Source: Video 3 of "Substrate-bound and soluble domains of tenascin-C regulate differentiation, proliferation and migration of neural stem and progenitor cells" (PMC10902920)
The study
The authors present fragments of the extracellular matrix protein tenascin-C to neural stem/progenitor cells from embryonic day 13 mouse (NMRI) cortex, either coated on the dish or dissolved in the medium, and study differentiation, division and migration.

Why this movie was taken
It is the example for the coated fragment 78 (constitutive fibronectin type III domains 7 and 8, fused to human Fc, 25 µg/ml) in a set of ten covering four fragments and controls. Dissociated neurosphere cells were plated on poly-L-ornithine plus fragment, with EGF, FGF2 and heparin to keep them proliferating. Single panel, unstained transmitted light (looks like phase contrast). Green is not fluorescence: it is the manually tracked path, drawn on afterwards. Imaging began about 2 h after seeding, every 6 min for 96 h; the file has 961 frames but about 481 distinct ones. The analysis used 0.645 µm per pixel; whether this holds for this file is unsure.

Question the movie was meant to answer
How do cells on this coated fragment move over four days, and how far?

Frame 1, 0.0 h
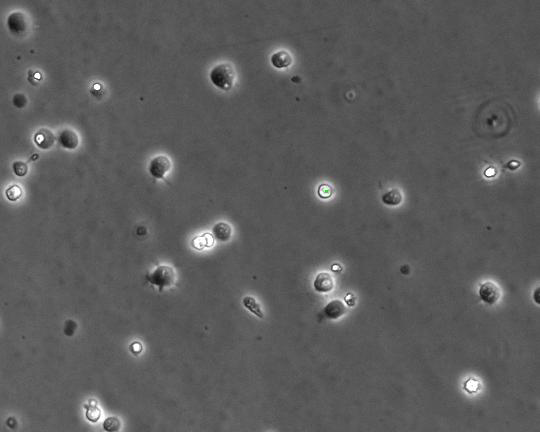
Neural stem/progenitor cells from embryonic mouse cortex, descended from the dividing cells that build its neurons and glia, have been taken out of neurospheres and seeded as single cells. EGF and FGF2, with heparin supporting FGF signalling, should keep them cycling. Poly-L-ornithine holds cells mainly by charge, whereas the tenascin-C fragment may engage specific surface receptors, which this movie cannot identify. To crawl, a progenitor must extend a process, grip the substrate, pull its body forward and release its rear; the movie tests how far cells do this on domains 7 and 8 over four days.

About two hours after seeding, the cells are attaching but have barely spread. Most are still round and well separated, with only a few pairs and small groups. Several thicker-bodied, phase-dark cells have put out short spikes or a stubby process, so polarisation has begun unevenly. One shrunken, granular, elongated body has no such spikes and is probably a dead cell or debris. The small, very bright cells are rounded up, perhaps loosely attached, dividing or dying; a still frame cannot separate these. Other shrunken fragments also suggest that some cells did not survive dissociation. The tracked cell is one of the small, bright, round ones, without a visible process, and its path has barely begun.

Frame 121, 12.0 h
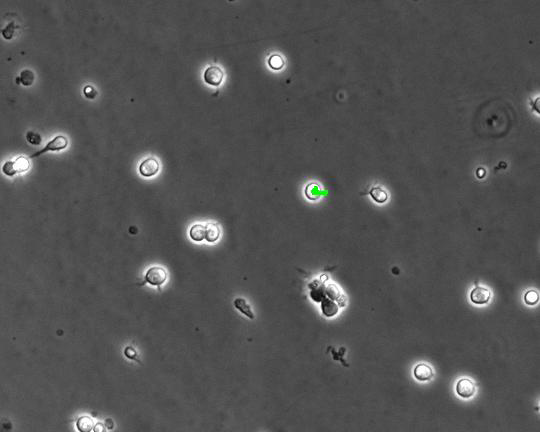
Over the first half day, the progenitors probe the substrate but gain little traction. Several push out short processes, withdraw them and try another direction, a cycle that probably reflects actin-driven protrusions failing to form grips strong enough to pull the body forward. Many bodies that were phase-dark at the start are phase-bright by 12 h, so the cells round up further rather than spread, and most stay nearly in place. The tracked cell also puts out brief, fine processes, most clearly at 7-9 h, yet remains round; its short path largely matches a field-wide shift shared by immobile debris, so it shows almost no crawling.

Contacts between cells change more. Two neighbours and a round cell that appeared by 2 h, probably settling from the medium, gather into a compact cluster by 8–10 h, suggesting that cell–cell adhesion competes well with substrate adhesion. Another cell now holds a long process toward a nearby pair. In the central group, one of three cells shrinks and turns irregular from about 5 h and is shed as a small bright body by 10 h, so it probably died; the remaining pair is not evidence of division. The elongated granular body keeps its shape and place throughout, as dead material would.

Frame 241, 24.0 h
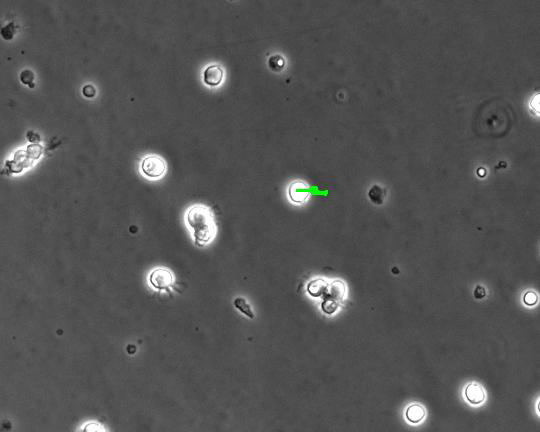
The population is now splitting into cells that survive, one of which probably divides, and cells that fail. The tracked cell stays round and almost in place until 23.4 h. Within the next 12 minutes it becomes two lobes separated by a deep cleft, the change expected when a rounded mitotic cell completes cytokinesis, and no neighbour is close enough to have joined it. By 24.0 h it looks single again and has shifted by less than one body width; daughters lying one above the other would look like this, although a furrow that reopened cannot be excluded.

At least four isolated cells shrink and turn phase-dark, probably dying: two had already collapsed by 16 h, soon after losing their processes, a third did so near 21 h, and the tracked cell's nearest neighbour by 24 h. Weak anchorage or delayed dissociation damage could each explain this. Several survivors look larger and brighter, consistent with growth, though tighter rounding contributes.

Movement comes in jumps. One cell jumps about two body widths between 18 and 20 h, forms blebs by 22 h, then rounds and relocates again; contractile force acting on weak grips, or drifting of a loosely held cell, fits. The cell that held a process toward a pair joins it in a compact cluster by 24 h, leaving feathery remnants, probably retraction fibres.

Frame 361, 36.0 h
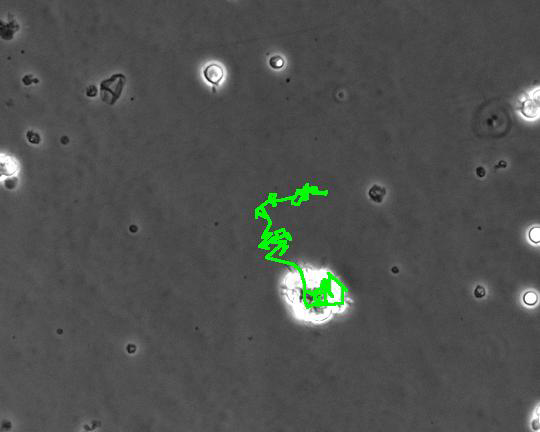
The survivors are now gathering into one aggregate, and the clusters travel farther than the isolated cells have so far. The left-central pair and a single neighbour join by 26 h and take in another cell by 28 h. The group then crosses several cell diameters to the nearly stationary trio. At 31.0–31.2 h fine dark processes reach across the gap between them, and by 31.6 h they are one mass, which suggests active pulling, although weakly held groups could also be nudged by medium flow. In other work, neural stem cells adhered irreversibly after about 5 s of contact, through filopodia or membrane (PMC3367915), so brief touch may suffice here.

The tracked cell is two-lobed again from 25.0 h and shows a cleft repeatedly up to 30.2 h, so it is probably a pair of daughters tumbling together. The doublet moves mostly after 28 h, zigzags, and is taken into the aggregate at 31.4–31.6 h, as the moving cluster meets the trio. Immobile debris rules out field shift as the cause. Its later looping path may mix its own movement with that of the group, because individual cells are hard to resolve there.

The elongated dark object disappears as the cluster passes over its position, so it was probably swept up. The isolated upper cell stays in place, so motility remains uneven.

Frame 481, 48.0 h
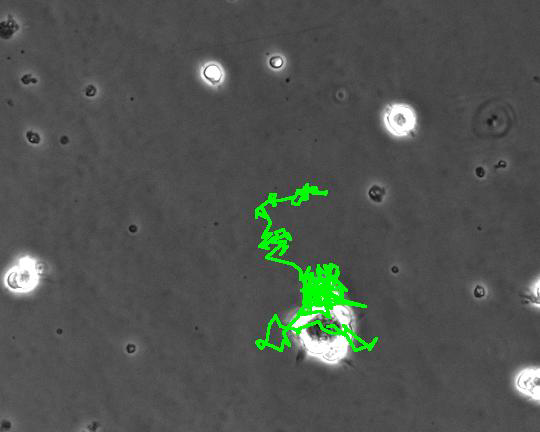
The progenitor clusters now behave as motile units, exploring the substrate without spreading onto it. The main aggregate changes from lobed to elongated and back to compact by 44 h while staying near its site, then moves about one diameter by 46 h. Fine processes splay from its rim, most clearly at 44–48 h, so member cells probably tug in competing directions. The tracked path becomes a dense tangle, then swings to both sides: total distance grows much faster than net displacement, and much of it may be the aggregate's motion.

Another cluster enters from the far edge and crosses several cell diameters, mostly by 44 h, then wavers, with leg-like processes at 46 h. Clusters moving in different directions past fixed debris weaken uniform flow as the explanation, although brief visits by single round cells suggest some cells float freely.

Two dark bodies ride the main aggregate's edge at 40–42 h, probably dead cells. Of the two upper bodies, the larger bright cell keeps a short process and barely moves; its smaller neighbour is the remnant of the cell that collapsed near 21 h and is inert. I see no clear division.

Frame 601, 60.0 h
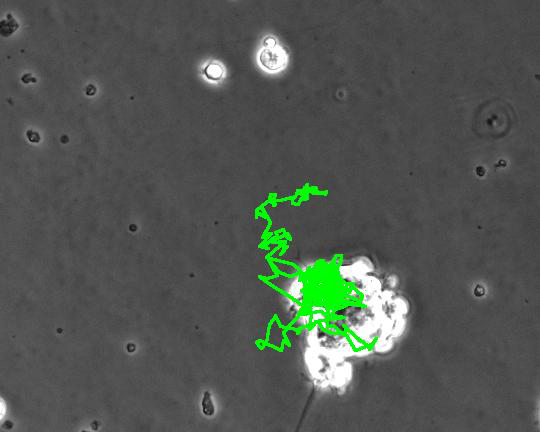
The aggregate grows here slowly at first, then abruptly by capture. Before any capture is seen, its projected area rises by roughly a quarter between 48 and 57 h, as division inside would produce, although looser packing contributes. The progenitors keep shifting between compact and lobed arrangements, with processes reaching out in different directions at 54–56 h, so adhesion holds them together while they still tug and rearrange. A much larger cluster enters by 57.2 h, touches at 58.4–58.6 h and merges, roughly doubling the aggregate. A long straight process trails toward where it came from, probably still anchored and stretched.

The round upper body, a small compact cluster, roams several diameters and briefly trails a process. It also gathers dead material: the tracked cell's collapsed former neighbour vanishes as the cluster passes over it at 51–52 h, and at 59.6 h the cluster reaches the small remnant of the upper cell that collapsed near 21 h, which now sits on its rim. The living upper cell still barely moves.

An elongated, probably dead body, much like the one swept up near 30 h, comes free beside the aggregate by 57 h and lies farther away by 60 h, so it was probably shed. The tracked path thickens, then swings sideways around the merger, adding distance with little net progress.

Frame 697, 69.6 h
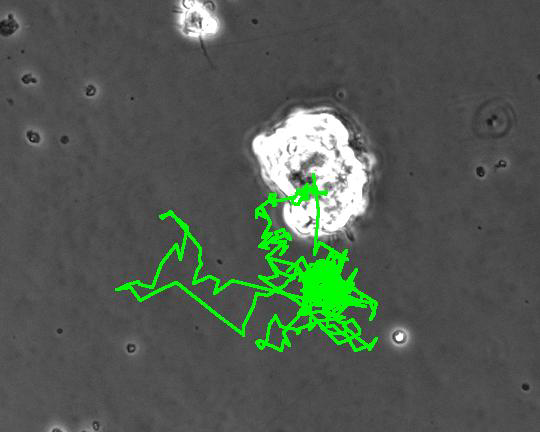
The main aggregate now migrates as a unit over much longer distances, yet its direction does not persist. It pulls in its lobe, and the trailing process is gone by 60.8 h; the long run starts about an hour later, so loss of that anchor may have helped but did not trigger it at once. By 63.2 h the aggregate has crossed about two of its own diameters; it lingers and becomes lobed and elongated at 64.8 h, then returns and turns toward the upper cells' region. A second cluster that has entered at the side barely shifts during the fast outward run, arguing against uniform flow. Weak grips that form and fail at the rim would explain such jumps.

Capture is seen only at small scale: the upper cluster takes up its long-stationary living neighbour between 63.0 and 63.6 h, and together they move off, trailing a process. The second cluster moves back out past the side edge by 67.4 h, while the main aggregate is still about a diameter away, so the two do not merge. Even so, the main aggregate covers roughly 15–20% more area by 67–69 h than at 61–63 h, which fits division or growth inside it better than capture.

The tracked path now ends close to its start: long travel, almost no net displacement, largely the aggregate's own movement.

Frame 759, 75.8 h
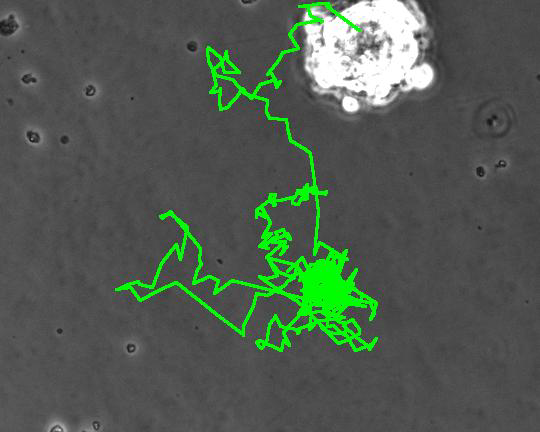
The aggregate keeps wandering as a unit and may absorb the upper cluster unseen. That cluster leaves past the field edge by 70.0 h, when the aggregate is still well short of it, with only its trailing process remaining in view until 70.4 h. The aggregate then arrives there and extends a lobe to the same edge at 70.6–70.8 h, so contact is likely but not shown. The progenitors then repack repeatedly: the group is broad at 71.7 h, elongates as it doubles back at 72.7 h, and is compact again when it moves partly out of the field after 74 h and back in, displaced sideways, by 75.8 h. Such reshaping suggests cells sliding past one another under contractile tension, with cell–cell adhesion keeping them together. Few long processes are visible, so short grips hidden beneath the mass may provide traction; some rolling or drift is possible, but fixed debris excludes field shift.

Round cells bulge from the rim, especially at 75.8 h: newly captured, loosening or mitotic, with no division resolved. A dark body left behind at 70.6 h then drifts away on its own, so it is probably a shed, loosely held dead cell.

The track's end stays near the aggregate's middle, so it essentially records group motion, now with real net displacement.

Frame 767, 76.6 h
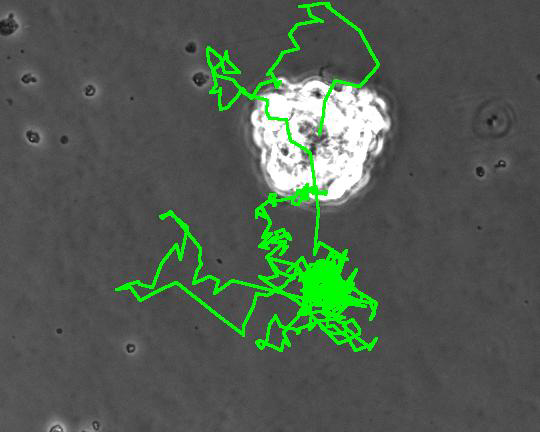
The aggregate doubles back again, travelling nearly its own diameter in under an hour, toward the place where it spent its first days. Its round rim cells suggest that it turns as it goes: they bulge at the bottom and right at 75.8 h, mainly on the right by 76.2 h and along the top by 76.3 h. The group may therefore be rolling or rotating on loose, uneven grips, though cells popping out and repacking would look similar. By 76.6 h the rim is scalloped without large bulges, so those cells were probably pulled back in or turned out of view; none visibly divides.

A dark, probably dead body enters at the field edge and moves in much the same direction, without visible contact. An unseen tether could drag it, but medium flow could carry both while stuck debris stays put. My earlier argument against flow, and the reading of active group migration, are weaker here. A short, thin strand remains at the trailing rim, perhaps a retracting process. The track still follows group displacement.

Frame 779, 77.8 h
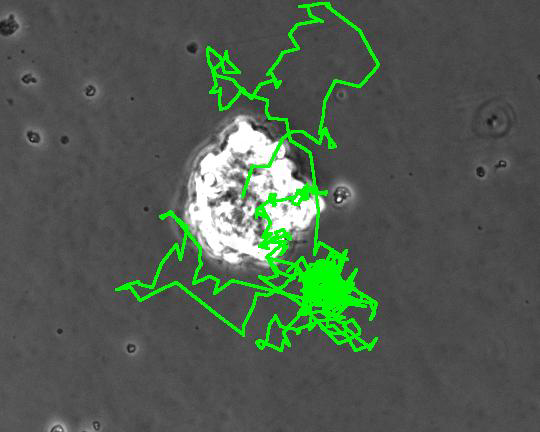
The aggregate now seems to turn as a whole while it wanders. It edges sideways until 77.0 h as bright round cells pop out on its leading side, then reverses, draws them back and runs about two-thirds of its diameter, fastest after 77.4 h. Between 77.4 and 77.6 h two rim bulges and the group's long axis swing the same way by roughly 50°, better support for rotation than before, though repacking could mimic it. Uneven grips pulling off-centre would produce such torque; no division is resolved.

The dark, probably dead body follows the aggregate's first move, stays put while the aggregate reverses toward it, then vanishes as the group passes over it, so it was probably swept up. An unseen tether pulling taut and then slackening fits this better than shared flow, although the body could simply have stuck. A granular body exposed beside the trailing rim at 77.6 h is probably a shed dead cell; it too shifts slightly after the group. The track records this reversal.

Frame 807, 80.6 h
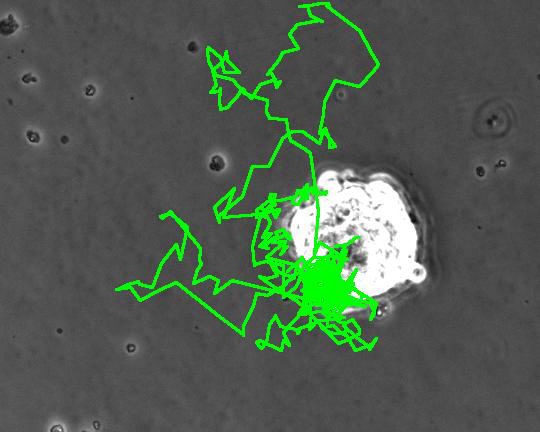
The aggregate loosens its hold on one place, then makes another fast run back through the area of its first days. It edges about until 78.7 h, moves away by nearly half its diameter by 79.2 h, then swings sideways and doubles partly back by 80.1 h before slowing. It broadens into a triangular mass at 79.7 h, elongates, and rounds up by 80.6 h. Such cycles fit competing pulls, with grips at one edge failing before cell–cell contacts do. No division is resolved.

A dark body, probably the dead one I thought was swept up, emerges behind the aggregate by 79.2 h and then barely moves while the group leaves. It was therefore passed over or carried only briefly, and no tether is evident now. The granular body first shifts with the rim, is lost from view by 79.7 h, and one like it lies at the lower rim by 80.6 h, so it was probably dragged along. The bulges give no clear new support for whole-group turning. The track follows the group.

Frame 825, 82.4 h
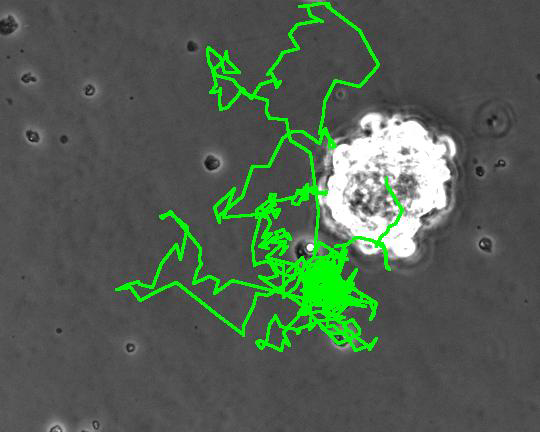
The aggregate reaches, recoils and then breaks away in another direction, as if grips on one side fail while another side keeps pulling. It shifts about a quarter of its diameter by 80.9 h and extends a pointed lobe by 81.2 h, which is gone by 81.5 h as round bulges erupt around the rim. Most are drawn back by 81.8 h. This speed fits a burst of contraction, squeezing out loosely held cells or large blebs; the paired bulges alone do not show division. The group lingers, nearly rectangular, until 82.1 h, then rounds up and moves over a third of its diameter by 82.4 h, its fastest step here.

Two probably dead bodies come free on opposite flanks and drift the opposite way to the group, arguing against shared flow and simple whole-group rotation. The granular body below is pushed along, then left behind, still shifting slightly without contact, so it is loosely held. The track follows these reversals.

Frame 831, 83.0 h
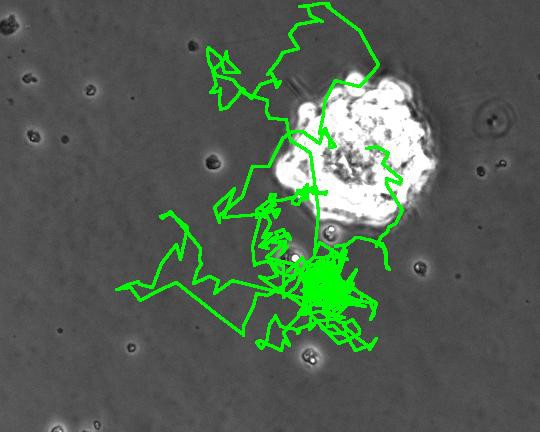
The aggregate again stretches, recoils and moves off, but part of this run may be passive drift. A rim bulge becomes a pointed lobe by 82.6 h and is gone by 82.7 h, as the group shifts away from that side by about a fifth of its diameter. Losing a grip there would let tension pull the lobe in. Round cells or large blebs then swell along the leading rim, and by 83.0 h the group veers sideways by a similar distance, with a rounded lobe on that side. Faint, straight strands outside the rim could be fine processes, but their attachment is unclear. No division is resolved.

A granular, probably dead body appears at the trailing rim at 82.7 h and lies free by 83.0 h. It and three other loose bodies shift toward the same side as the group while stuck debris stays put, so local flow or unseen tethers probably contribute; this weakens my last argument against shared flow. The track records both moves, not necessarily crawling.

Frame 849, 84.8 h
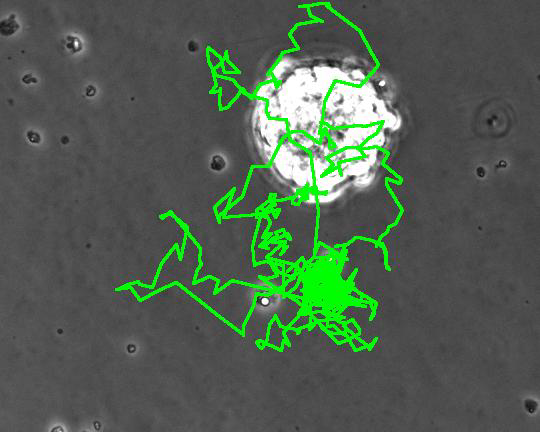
The aggregate keeps pulling and recoiling, and here its own traction can be partly separated from drift. It shifts sideways by 83.3 h and then toward the site of its first days by 83.6 h, while two loose, probably dead bodies move roughly the same way past stuck debris, so flow may help carry it. By 83.9 h it has reversed by about a quarter of its diameter, yet the loose body still in view keeps going away from it. Shared flow cannot explain that reversal; grips or tethers pulling the group back fit better.

A blunt lobe stands out at 83.9 h and is drawn in by 84.2 h. At 84.5 h a round, ring-like body sits on that flank, probably a swollen cell or large bleb, and is gone or changed by 84.8 h; I see no division. The group then rounds up and moves back the other way, again alongside loose bodies, so drift may contribute. The track records this zigzag, with net displacement of only about a quarter diameter.

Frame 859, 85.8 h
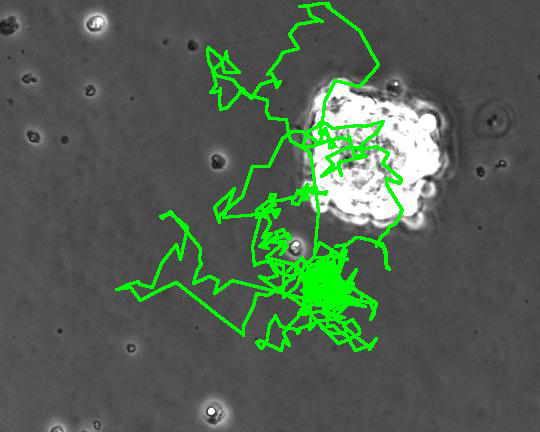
The aggregate now moves against the local drift, the clearest sign here that it makes its own traction. At least four loose, probably dead bodies drift past stuck debris toward the lower left. The aggregate goes with them only slightly until 85.0 h, then reverses and ends about two-fifths of its diameter toward the opposite side, with most of the run after 85.1 h. Simple shared flow cannot produce this, although convection could differ higher in the medium, where so thick a mass reaches.

The progenitors also repack: the round mass becomes squarish, extends a broad corner lobe by 85.5 h and has drawn it in by 85.8 h. The lobe covers a granular body beside the rim, which reappears almost in place, so it was overrun rather than carried. Round bulges then line the leading rim, probably loosely held cells or blebs under contraction; none visibly divides. The track records the group's run.

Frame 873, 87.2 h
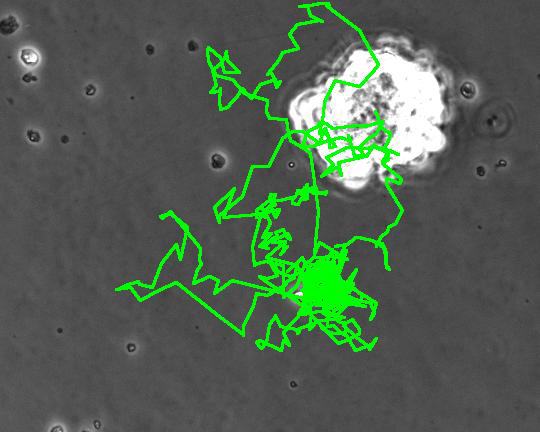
The aggregate again repacks and then moves against the local drift, supporting traction of its own. It shifts toward the lower right by 86.3 h as round cells or large blebs bulge along that side. It is broader at 86.7 h, then reverses and moves up and left by over a third of its diameter by 87.2 h. Several loose, probably dead bodies meanwhile drift toward the lower left past stuck debris, so flow might share the leftward part but not the upward part.

By 87.0 h a blunt lobe reaches out on the left flank, and by 87.2 h a notch separates other lobes. Subgroups pulling in different directions, with grips failing at the opposite rim, would explain this. A ring-like bulge stands at the right at 86.7 h and one like it at the lower right at 87.0 h; rotation or separate blebs could explain that, and none visibly divides. The granular body on the upper rim shifts rightward with the group, then comes free by 87.0 h, probably a dead cell carried briefly. The track follows the group.

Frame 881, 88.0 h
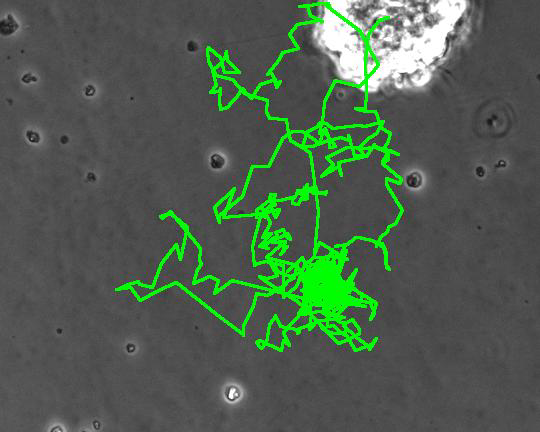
The aggregate makes one of its longest recent runs, directly against the local drift. At first it mainly contracts: by 87.5 h its lobes and notch are gone and the mass is nearly circular, as expected if grips failed and cell-cell tension pulled the subgroups in. It then accelerates, covering about three-fifths of its diameter in all, and is partly outside the field by 87.9 h. At least three loose, probably dead bodies meanwhile drift the opposite way past stuck debris, so simple shared flow cannot carry the group. If the pixel scale holds, its trailing rim peaks near 2 µm/min, fast for crawling progenitors, so rolling, tether recoil or a different current higher in the medium remains possible.

Fine straight strands splay from the trailing rim at 87.9 h, probably stretched processes or retraction fibres, which would mean real, yielding contact with the coating.

The mass itself has kept enlarging: by 86–87.5 h it covers about 80% more area than at 61–63 h, a gradual rise with no sizeable capture seen inside the field. Division and growth of its cells are the likeliest cause, although flattening or capture while it was partly out of view may add to it. No single division is resolved, and the track follows the group.

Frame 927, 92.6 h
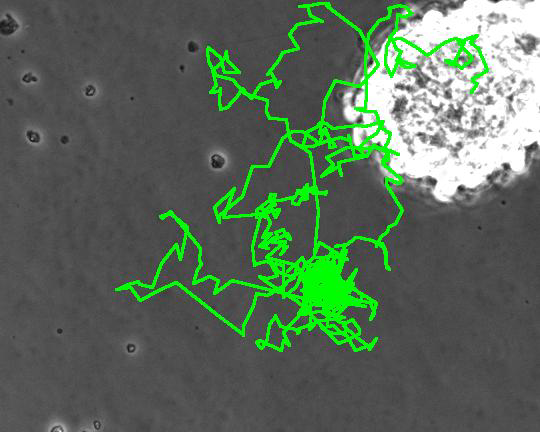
The aggregate has very probably captured another large cluster, its most obvious enlargement since 60 h. It first wanders back into the field, shifting right and downward with little progress between 89.5 and 90.3 h. By 91.1 h a second bright mass shows at the field's upper right corner, and by 92.6 h the rounded aggregate is about a third wider, and covers at least half as much area again, compared with 91 h. That is far too fast for proliferation. Flattening seems less likely, because the rim stays scalloped with round cells and no progenitors spread onto the coating. Merging is still inferred, as the contact lies near the edge.

Loose bodies again test for flow: one drifts steadily toward the lower left, while a smaller dark body exposed at the trailing rim by 90.3 h moves toward the lower right, so no single current carries everything. The group overruns several stuck bodies. Rim bulges shift without a visible division, and the track follows the group.

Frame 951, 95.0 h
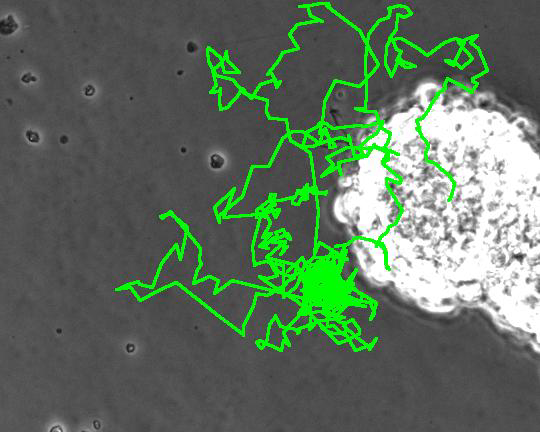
The aggregate now makes its clearest late capture, joining another large cluster within about half an hour. Back in view by 93.4 h, it is a single, nearly circular mass with no separate partner and nearly twice the projected area it had at 91 h, which confirms the merger I inferred by 92.6 h and shows that the joined clusters rounded up within about two hours. The aggregate moves down and left, then turns down and right after 93.8 h and lengthens in that direction. At 94.6 h a bright edge appears at the lower right field border; by 95.0 h a broad mass there is continuous with the aggregate, with only a shallow notch marking the junction. This is far too fast for growth. Tension through an unseen process could have drawn the two together, or they may simply have met. Broad contact suggests strong cell–cell adhesion, but the cells have not visibly mixed.

Dark strands lie exposed at the trailing side, perhaps retraction remnants or stretched processes. Bulges come and go, with no division resolved. The track records group displacement of over half a diameter.

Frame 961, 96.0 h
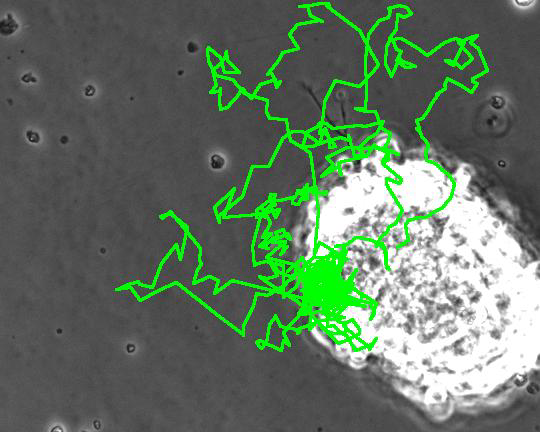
The newly joined clusters smooth into one mass within an hour, behaving like slowly fusing liquid droplets, though rounding is not complete. Their junction notch flattens by 95.2–95.5 h, while the mass is still drawn out diagonally; by 96.0 h it is a broad oval, still about 1.4 times longer than wide where visible, with only shallow unevenness and one side cut by the field edge. Strong cell–cell adhesion plus cortical tension would minimise exposed surface this way, although turning could hide part of the notch. Mixing of the two cell groups remains unresolved.

The aggregate also shifts down and left by about a quarter of its diameter. Straight strands splay from its trailing rim, probably stretched processes or retraction fibres left on the coating, so traction seems real, though flow may contribute. A rim bulge is replaced by a granular body that stays behind, probably a shed cell. No division is resolved.

The track ends only about 60 µm from its start if the pixel scale holds, less than half the final aggregate's width: a long path with little net displacement, mostly collective motion after an almost stationary first day, not one cell's crawling.

